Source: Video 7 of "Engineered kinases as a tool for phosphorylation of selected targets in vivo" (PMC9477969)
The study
The authors fuse the catalytic domain of the Drosophila kinase Rok (N-Rok) to small binders of fluorescent proteins, aiming to direct it to a chosen tagged target, and test these tools in fly embryos. Here the target is Sqh::GFP, the myosin II regulatory light chain.

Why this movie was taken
To follow tracheal (respiratory) development live with each kinase variant expressed in tracheal cells by btlGal4. All embryos carry sqh_Sqh::GFP (green); mCherry-nls (magenta) marks nuclei of btl-expressing tracheal cells. Five labelled panels, one embryo each. Top, left to right: control without kinase; N-Rok::vhhGFP4 (GFP nanobody, ZH-86Fb insertion); N-Rok::dGBP1 (nanobody designed to be degraded unless bound to GFP). Bottom: left, N-RokDead::vhhGFP4 (catalytically inactive); middle, N-Rok::vhhGFP4 Vi (same active fusion, different genomic insertion); right, empty. Dorso-lateral views, Leica SP5 confocal, 40×, from germ-band retraction to late embryogenesis, every 10 min; printed clock 0 to 650 min. Scale bar 50 µm.

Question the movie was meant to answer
Does expressing each kinase variant in tracheal cells affect Sqh::GFP distribution, tracheal cell behaviour or the shape of the tracheal network, and if so when?

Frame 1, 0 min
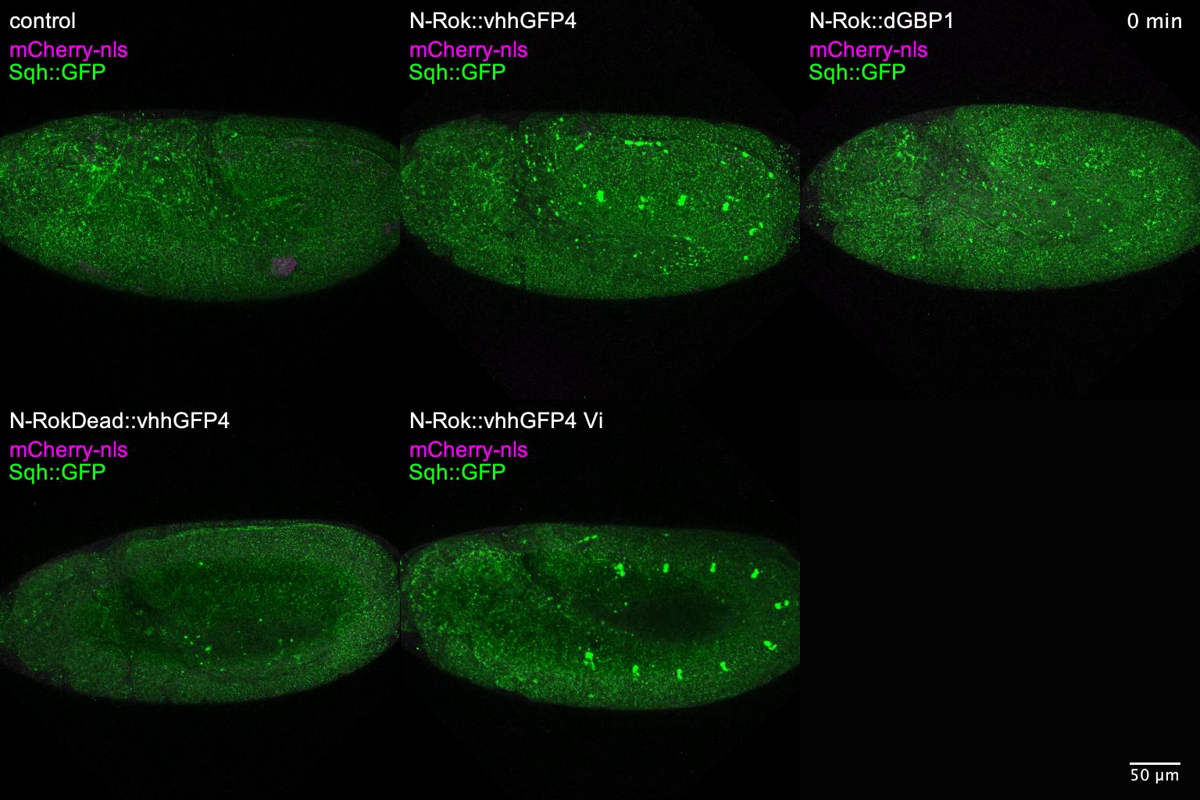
The system is the developing Drosophila trachea, built from ten segmental clusters of ectodermal cells per side that invaginate, branch and fuse into a continuous tube network. Non-muscle myosin II supplies contractile force: Rok phosphorylates its regulatory light chain, Sqh, favouring filament assembly and pulling on actin, normally under tight spatial control. Here btlGal4 makes tracheal cells produce a Rok catalytic domain tethered to Sqh::GFP, which could override that control. Because surrounding tissues also carry Sqh::GFP but not the kinase, they serve as an internal comparison. The catalytically dead fusion tests whether nanobody binding alone has effects.

The embryos still have extended or only beginning-to-retract germ bands. Both active vhhGFP4 embryos already concentrate Sqh::GFP into intense foci, repeated once per segment; in the Vi embryo they follow the folded germ band around the posterior end. Their spacing fits the tracheal primordia, suggesting that kinase recruitment drives myosin accumulation, probably at apical surfaces of invaginating cells. Control and dead-kinase embryos lack a comparable series, and N-Rok::dGBP1 shows only smaller, scattered puncta. Invaginating pits normally enrich myosin too, so stage or focal plane could contribute. mCherry-nls does not yet resolve tracheal nuclei, probably because the reporter is still accumulating and maturing, so tracheal identity rests on position.

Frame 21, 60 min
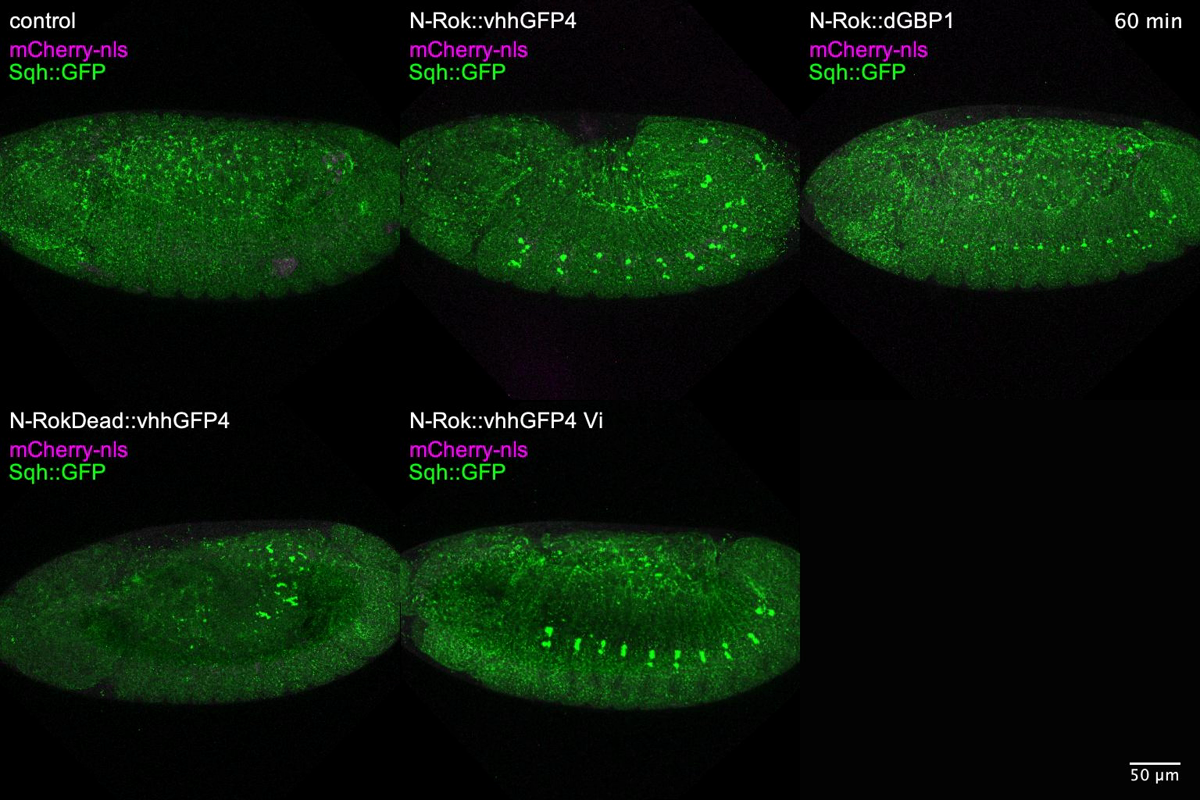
The germ bands retract, most obviously between 30 and 50 min, carrying the tracheal primordia toward the posterior and exposing the dorsal tissue, probably amnioserosa, whose Sqh::GFP is punctate in control embryos too. In N-Rok::vhhGFP4 the tail has drawn back only to about mid-embryo and is still folded onto the dorsal side, where Sqh::GFP lines fan out from the amnioserosa edge into the flank; the Vi embryo is further along. Retraction therefore starts despite the tracheal kinase but lags in one of the two lines.

In both active vhhGFP4 embryos the intense foci persist and travel with the segments, so the myosin accumulation outlasts a brief invagination pulse. The Vi foci form a regular row of compact or dorsoventrally elongated bodies. The N-Rok::vhhGFP4 foci now appear as several smaller spots per segment, perhaps because apical surfaces are separating as branches bud. N-Rok::dGBP1 has gained a row of small segmental foci, first recognisable at about 30 min, suggesting a similar but weaker or later effect. The control shows no such row. The dead-kinase embryo has bright clusters without segmental order in its exposed dorsal tissue, so they are probably amnioserosal. Tracheal nuclei remain essentially unresolved.

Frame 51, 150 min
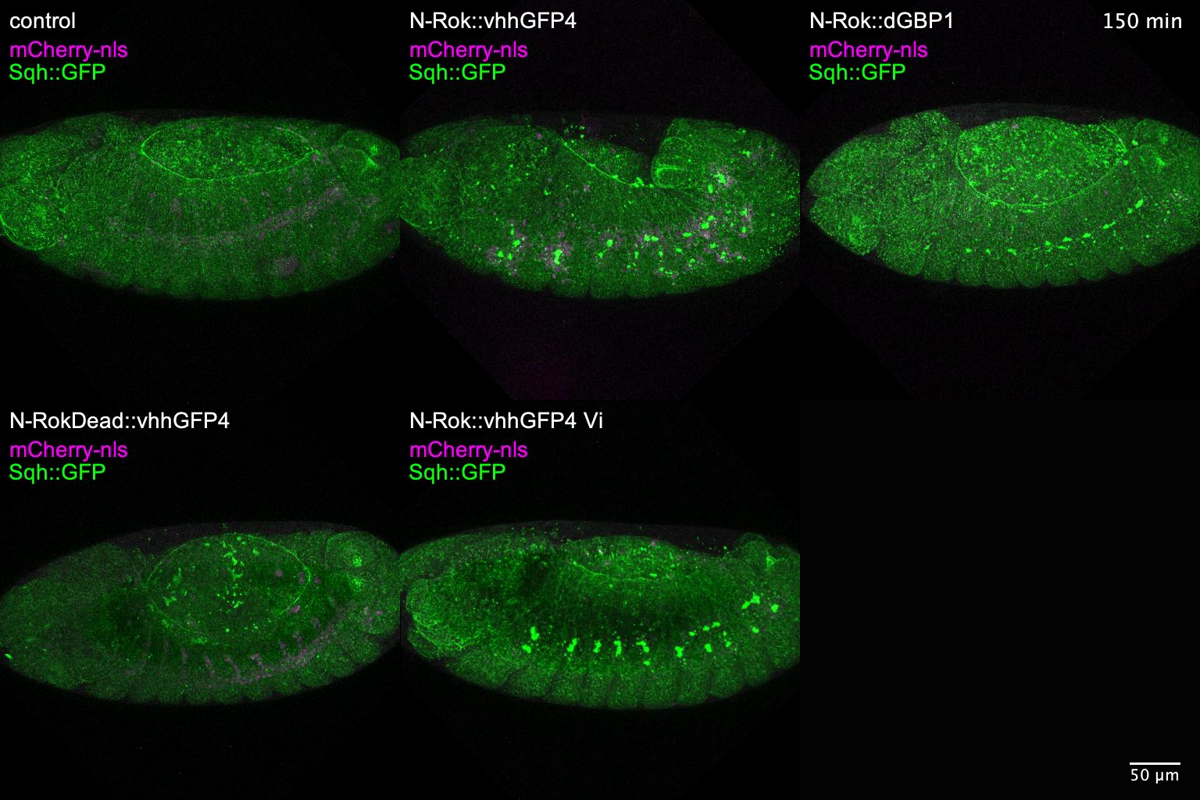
The tracheal cells can now be identified, and they behave differently with and without the active kinase. From about 90-100 min, mCherry-nls nuclei in N-Rok::vhhGFP4 appear clustered around the Sqh::GFP foci, confirming that the myosin accumulates in tracheal cells. The clusters stay patchy and disordered, while control and dead-kinase nuclei form a faint longitudinal band, with regular segmental branches clearest in the latter and no matching foci. Binding alone therefore does not reproduce the effect; excess contractility probably holds cells together and hinders branching. The Vi foci become larger and more irregular, and N-Rok::dGBP1 keeps smaller ones, some elongating posteriorly, but their nuclei are too faint to judge branching.

Outside the trachea, a myosin line edges the amnioserosa in all five embryos, probably the cable preparing dorsal closure, so this epidermal step does not need a normal trachea. The dead-kinase clusters stay over the amnioserosa, so they are not tracheal. N-Rok::vhhGFP4 remains folded dorsally: its fold has barely moved since 60 min, so retraction has stalled, for reasons one embryo cannot establish.

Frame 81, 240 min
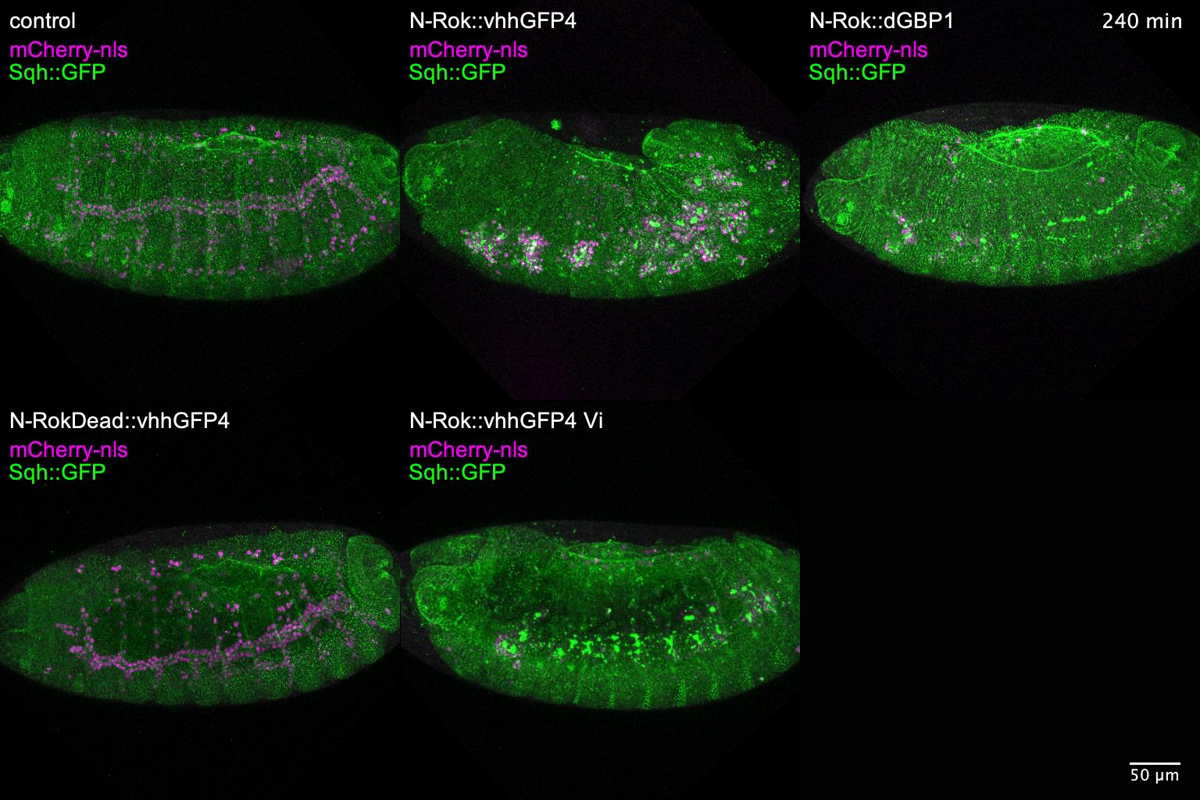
Tracheal cells without active kinase complete the main phase of network building, while those with N-Rok::vhhGFP4 stay trapped in clusters. By about 190-210 min, control and dead-kinase nuclei form a longitudinal band, probably the dorsal trunk, with thin nuclear rows along segmental branches. The trunk also shifts dorsally as the amnioserosa narrows to a slit, by about 35 µm in the control and 25 µm so far in the dead-kinase embryo; in other embryos this shift is coupled to dorsal closure through a matrix shared with the epidermis (PMC13260368). Normal branching despite the dead fusion again points to kinase activity as the cause.

In N-Rok::vhhGFP4, mCherry-nls brightens but the anterior clusters remain separate. From about 190-220 min at least two become rosettes, with nuclei ringing a shrinking Sqh::GFP core, as if cells were drawn to a shared apical centre. The posterior clusters form a disordered mass. High contractility probably resists migration and rearrangement.

The Vi foci break into irregular fragments, with nuclei clear mainly at the two ends and no visible trunk. In N-Rok::dGBP1, posterior foci lengthen and nearly join, perhaps marking the apical surface of a forming tube, whereas anterior foci stay separate, suggesting a milder defect. N-Rok::vhhGFP4 remains folded.

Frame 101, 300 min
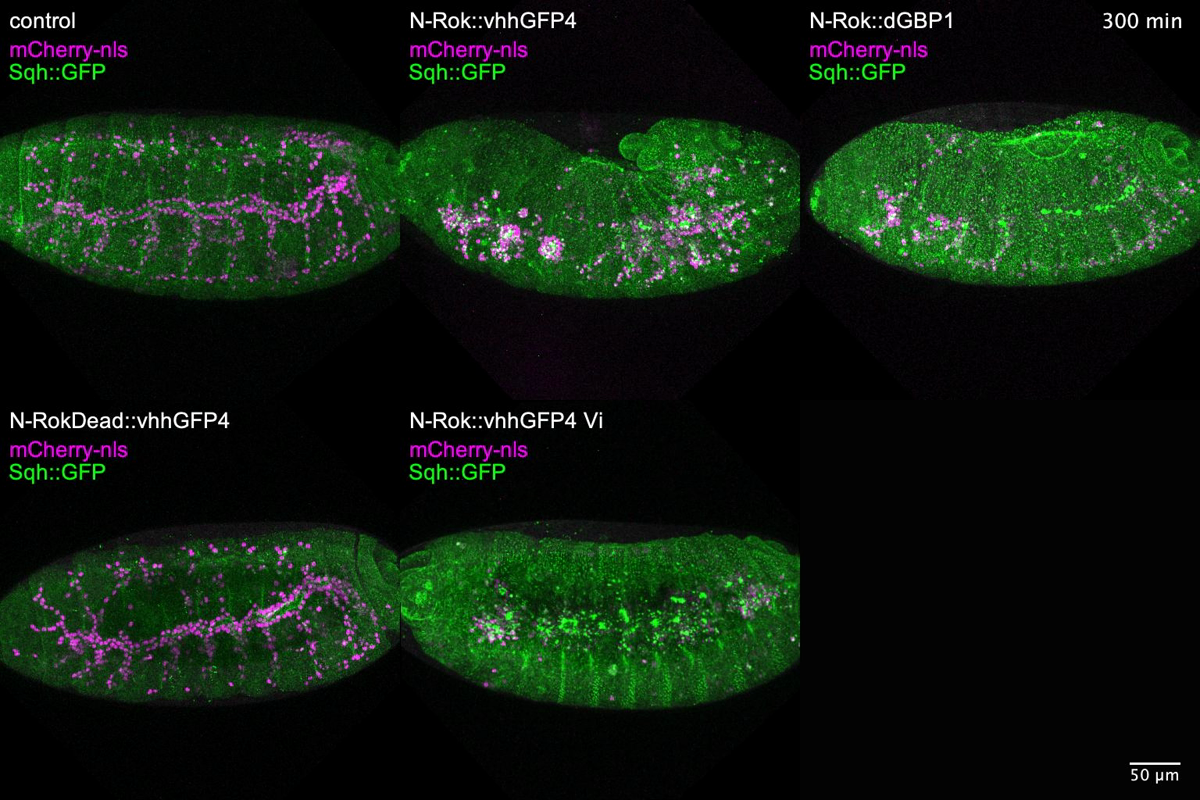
Tracheal cells without active kinase now refine a completed network, while those with N-Rok::vhhGFP4 settle into separate islands. Control and dead-kinase nuclei resolve into a slimmer, continuous trunk with spaced single-file branches, consistent with cells elongating along their tubes. In the posterior dead-kinase trunk, Sqh::GFP lines run between nuclear rows from about 270 min, probably marking the apical surface around the lumen. This trunk keeps moving dorsally, by roughly a further 25 µm, as its closure finishes.

In N-Rok::vhhGFP4, the anterior rosettes tighten and round up, their brighter nuclei packed around Sqh::GFP-rich cores, as expected if contraction toward the centre continues. The posterior mass splays into short strings, so some outgrowth survives without making a network. Vi foci scatter further, some becoming ring-like, and nuclei remain clear mainly at the ends. In N-Rok::dGBP1, brightening nuclei reveal disordered anterior patches plus some ventral branches, supporting a milder defect.

The dorsal slit disappears in control, dead-kinase and Vi embryos, suggesting closure, so a failed trachea does not prevent it in Vi. It narrows in dGBP1, while N-Rok::vhhGFP4 stays folded.

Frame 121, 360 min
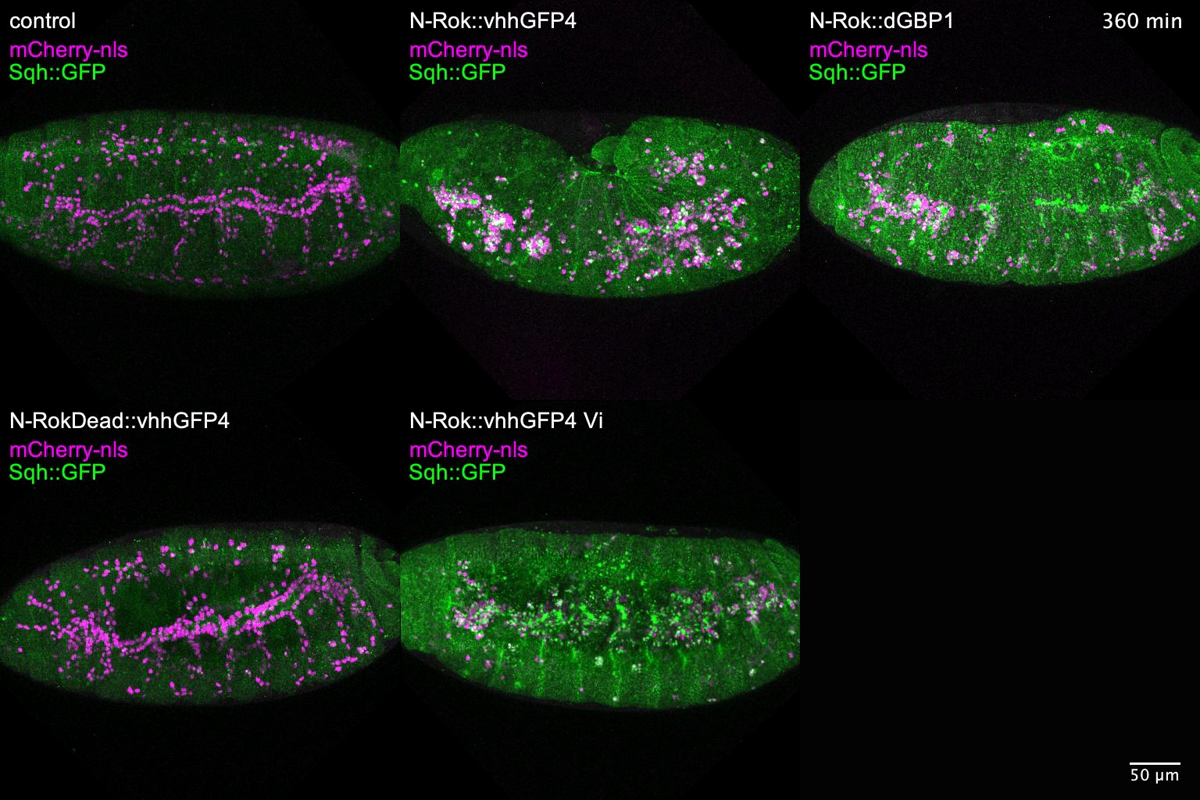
Tracheal cells without active kinase now hold their places around a tube. Control and dead-kinase trunk nuclei sort into two closely parallel rows, clear in the control by about 320 min, as expected if cells are flattening around a widening lumen, although the lumen itself is not labelled. Their segmental branches persist, so this is refinement, not new branching. At 340 min the dead-kinase dorsal-branch nuclei are briefly stacked in columns, probably a first body movement during the image stack.

N-Rok::vhhGFP4 cells pack more tightly instead: the anterior islands partly join into an irregular chain, a rosette persists, and the posterior strings thicken into clumps with Sqh::GFP-rich centres. Contact between clusters therefore does not restore a tube.

In N-Rok::dGBP1, the posterior foci merge into an almost continuous Sqh::GFP line, now faintly flanked by nuclei, supporting the idea of a joined apical surface, while the brightening anterior nuclei form a broad, disordered mass. Defect severity thus varies along this embryo's trachea. Its dorsal opening shrinks late and unevenly to a small hole.

Vi nuclei now emerge in the middle segments too, scattered among Sqh::GFP fragments without a trunk. Their earlier absence was probably weak reporter signal rather than missing cells, though death of some cells remains possible.

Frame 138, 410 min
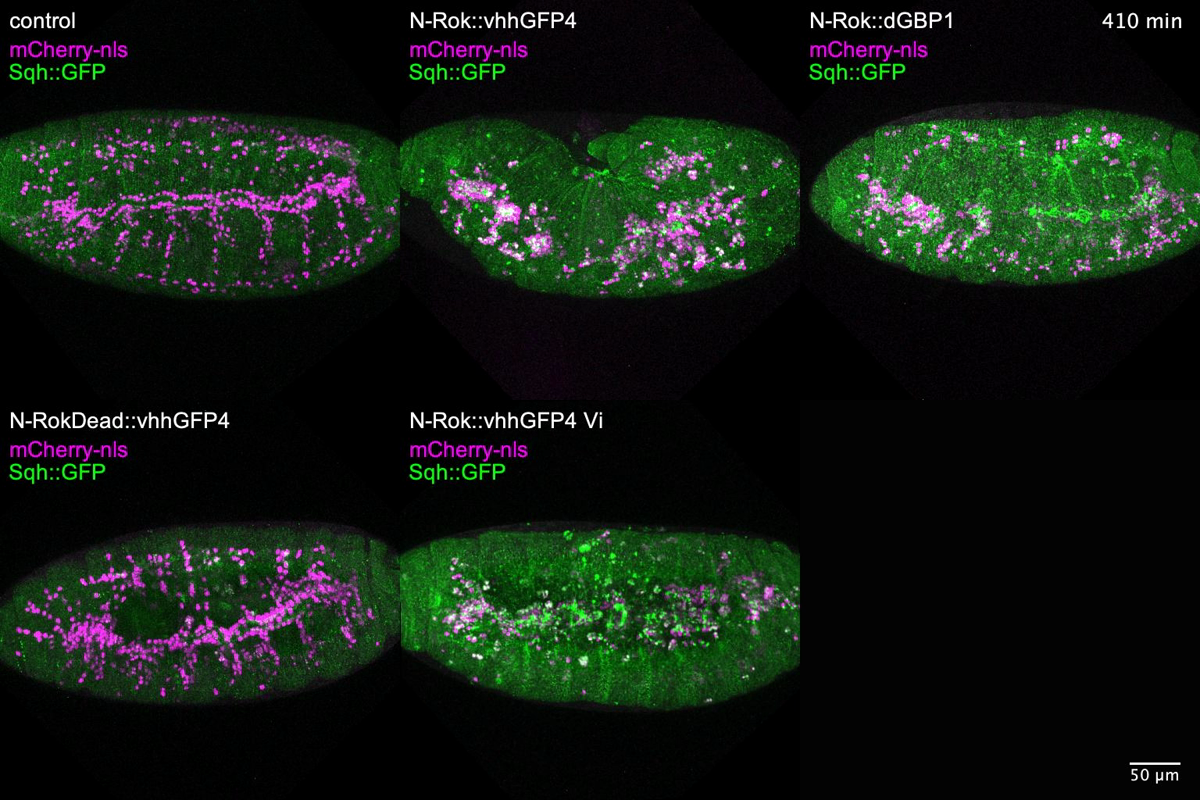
Tracheal cells without active kinase keep a stable network. In the control, the trunk's paired nuclear rows straighten over most of its length, and single-file branches stand out more sharply down to a longitudinal row near the ventral side. The dead-kinase trunk spreads to about twice its width at 390-400 min and narrows again by 410 min, while dorsal nuclei stack into columns. So quick a reversal fits the embryo twitching or rolling as its muscles become active, rather than a tube defect.

In N-Rok::vhhGFP4, the anterior chain condenses into dense clumps and the posterior masses stay disordered, so the cells show no late recovery. Sqh::GFP lines still converge on the unresolved dorsal fold.

Vi myosin in the middle segments gathers into a few irregular bodies and a ring among scattered nuclei, still without a trunk. Rounder Sqh::GFP bodies without mCherry-nls lie beneath the closed dorsal midline, so they are probably internalised amnioserosa rather than trachea.

The N-Rok::dGBP1 posterior line, flanked by nuclei, turns beaded with small loops, suggesting an apical surface of uneven width. Its anterior cells remain massed. Dorsally its opening has closed, leaving a pucker from which Sqh::GFP cables radiate toward the posterior trunk, probably an epidermis under uneven tension.

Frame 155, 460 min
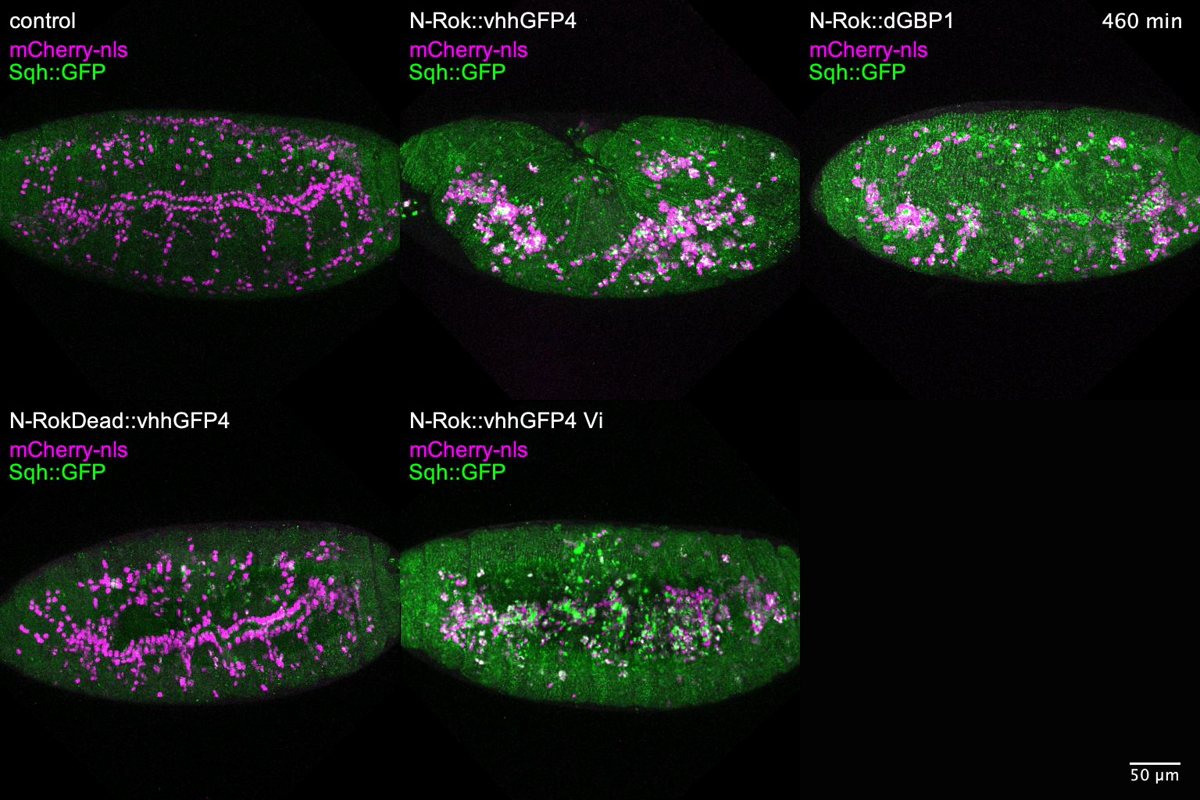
Tracheal tubes lacking active kinase withstand the embryo's movements. The dead-kinase trunk repeatedly appears as several rows, most strongly at 440 min, then returns to two neat parallel rows by 460 min. Such quick reversal fits an intact tube shifting during image acquisition, probably from muscle twitching, and supports the earlier reading that its ragged look was not a defect. The control trunk and branches keep their layout.

Cells with N-Rok::vhhGFP4 still build no tube: the anterior clumps persist and the posterior mass lies as an oblique, disordered band. From about 450 min, bright material carrying both markers sits outside this embryo's anterior end, possibly shed tracheal cells or fragments, though its origin cannot be traced.

More Vi nuclei brighten among the middle Sqh::GFP fragments, so reporter-positive cells or remnants persist there, but remain scattered. In N-Rok::dGBP1, the posterior myosin line thins and fades between its beads while the anterior mass remains, so late partial joining has not produced a normal trunk.

